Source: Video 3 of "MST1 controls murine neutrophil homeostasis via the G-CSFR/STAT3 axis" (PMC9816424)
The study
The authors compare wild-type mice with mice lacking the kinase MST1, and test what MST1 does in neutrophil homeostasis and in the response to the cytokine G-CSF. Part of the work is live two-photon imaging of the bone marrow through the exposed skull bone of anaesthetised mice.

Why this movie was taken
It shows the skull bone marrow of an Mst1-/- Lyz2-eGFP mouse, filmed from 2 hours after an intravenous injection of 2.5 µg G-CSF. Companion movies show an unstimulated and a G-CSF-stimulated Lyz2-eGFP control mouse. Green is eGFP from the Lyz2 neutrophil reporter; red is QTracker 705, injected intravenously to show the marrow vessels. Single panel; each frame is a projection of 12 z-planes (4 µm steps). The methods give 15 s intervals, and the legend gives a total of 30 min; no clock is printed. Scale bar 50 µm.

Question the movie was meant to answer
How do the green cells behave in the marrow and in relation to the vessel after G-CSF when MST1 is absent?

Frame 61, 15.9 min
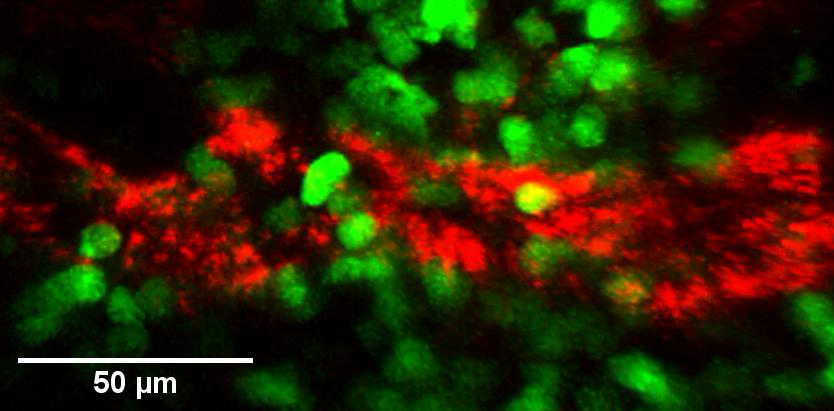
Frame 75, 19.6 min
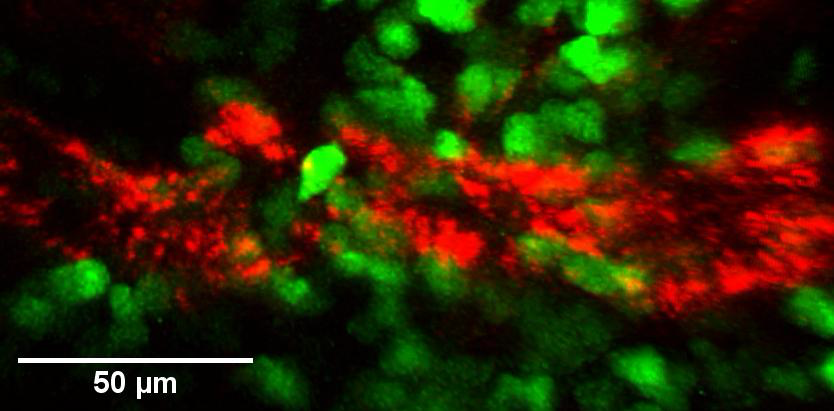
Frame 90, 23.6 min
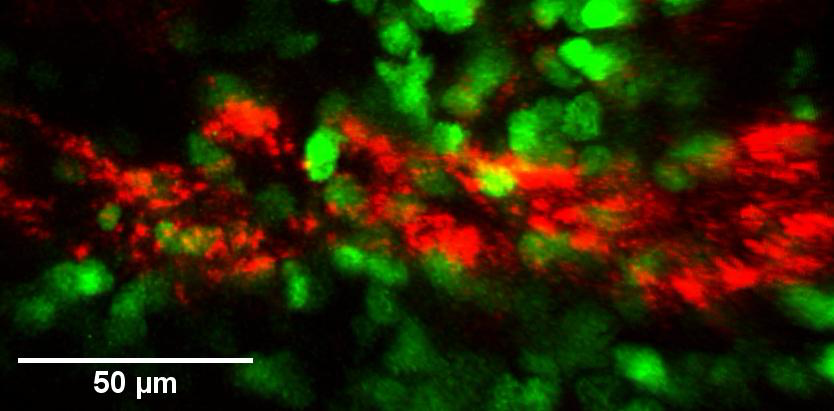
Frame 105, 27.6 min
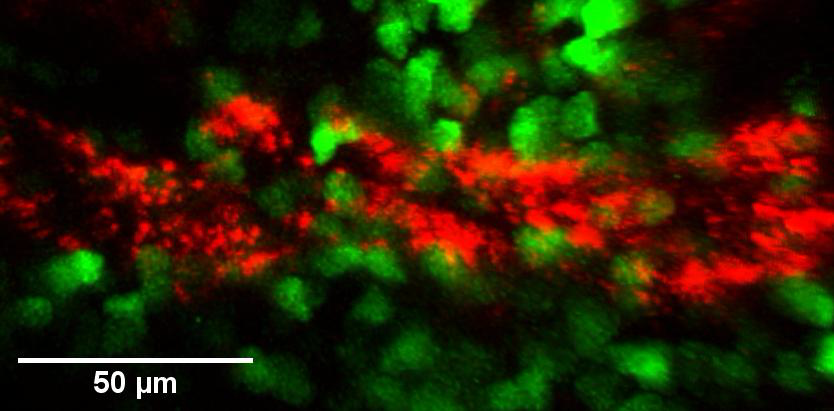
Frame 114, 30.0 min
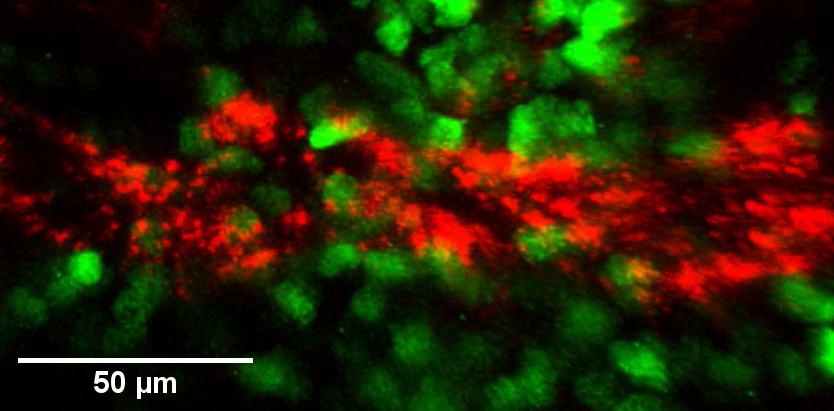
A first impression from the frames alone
Anchored neutrophil shrinks to a small bright remnant behind a dim front over the tracer: possible late, stalled or reverse crossing. Seen: from 26.3 min the cell sends a protrusion sideways over the tracer-lined margin. By 28.1-30.0 min only a small bright rear is left, with a dim tracer-overlapping extension ahead of it, and the bright footprint is about half its mid-movie size. Known: a neutrophil passing through a narrow endothelial pore has part of its body on each side. Inference: this is the strongest candidate in the movie for a cell threading the wall without MST1. Its side and direction are unknown, and it may simply be turning out of the imaged depth.

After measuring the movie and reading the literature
Marrow neutrophil reaches along vessel edge, no crossing
One bright neutrophil beside a marrow vessel loses its old tail and pushes a dimmer arm along the tracer-marked edge, and in the flattened images it never passes from one side of that edge to the other, unlike a cell seen in the control movie.

What cannot be tested comes first: the movie has no z-planes and no wall marker, so crossing in depth can be neither shown nor excluded. This is one cell in one film.

A very bright green cell stays at a gap in the tracer-lined vessel margin for all 114 frames. Late in the film its bright area falls to about 24 µm², from 61 at mid-movie and 41.5 at the start; at a lower level its footprint ends near where it began, 53-58 against 60 µm². A dimmer arm grows from it. It starts as a spike at 23.6 min, earlier than reported, extends, pulls back, then holds, with the tip moving from about 8 to 16 µm. The old lower lobe disappears.

Does it thread the wall? About two-thirds of the projected signal loss comes before the arm is clear, so it is not simply cell content moving into the arm. The waist is mild, 3.4-4.5 µm. The useful test is which side of the tracer line the green lies on. A control exists: in the G-CSF-treated control mouse, one cell passes a gap in the tracer line at frames 84-102. Green above the line rises from 41 to 90 and below falls from 114 to 71, and a round cell ends above the line. The target cell shows nothing like this: its arm stays on the band through frames 94-114, with almost nothing beyond it, +11 in the last frame.

Several results weaken my reading. Signal falls 37% from its peak. A dim neighbour just above fades from 58 to 32, so a local depth change is possible, and whole-frame green drops about 20%. I first thought such shrinkage was ordinary because loose tracks gave 12 of 20 in the control. With merges and edges removed it is 1 of 12 or 2 of 7, and that stricter tracker loses the target itself, so I drop the claim. In the control, frames 22-42, overlapping cells can also make a bright body with a dim arm.

Best reading, about 0.65: an attached neutrophil re-extends along the margin. Depth tilt or overlap is about 0.2, crossing about 0.12. The cause and any role of MST1 are untested. The source paper counts fewer, not zero, intravasating cells without MST1 (Fig. 2F) and does not describe this cell. Slow crawling and failed crossing are already described elsewhere, in another mutant and other vessels.

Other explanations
(1) Crossing in either direction, about 0.12. For: margin position, two-part shape, overlap with tracer. Against: no side transfer in 24 frames of arm life whereas the control event shows it; no tight neck; shrinkage precedes the arm. A crossing along z would escape this test.
(2) Tilt out of depth, or a second dim cell overlapping, about 0.2. For: 4 µm steps, projection, 37% signal loss, neighbour above fading; in Video 2 frames 22-42 a bright body and dim cells overlap, then separate. Against: that neighbour is steady (56-60) while the arm first grows (frames 90-101), and the arm leaves the body continuously.
(3) Bleaching, global focus or red bleed-through, about 0.03. Against: the dim cell below is flat (100-115) and red falls while green rises, r = -0.89. For: whole-frame green falls about 20%.
(4) Death or fragmentation: unlikely; the cell probes actively.

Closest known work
Nearest opened: PMC9816424 (source): same mice and movie, counts of intravasating cells; no single-cell shape. What is left as new is only one cell's arm along the margin.
PMC8202015 (opened passages): two-photon skull marrow with LysM-GFP neutrophils and a mobilisation-defective mutant; long luminal crawling and failed crossing described in cremaster vessels. Different gene and site.
PMC7363928 (opened passages): calvarial two-photon imaging of neutrophil mobilisation with labelled endothelium, after lactate; population measure.
PMC2250804 (opened passages): pseudopod, endothelial cups and domes in inflamed muscle; opposite direction.
PMC3625565 (opened; no match to the searched words).
Kurz et al. 2016 (Mst1 and basement membrane, cited by the source): not found by search and not in the open collection at the id tried; not read.

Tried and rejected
Claim that footprint halving is ordinary in the control: dropped, because strict tracks give 1 of 12 or 2 of 7 and the strict tracker loses the target. My earlier count of 10 of 20 for Video 2 was also a miscount: the loose list has 12 of 20. Map of passing cells as a lumen mask: puts the cell beside the flow zone but cannot set its side. Drift corrected; no duplicate frames. Projected signal is not volume: core clipped, projection type unknown.

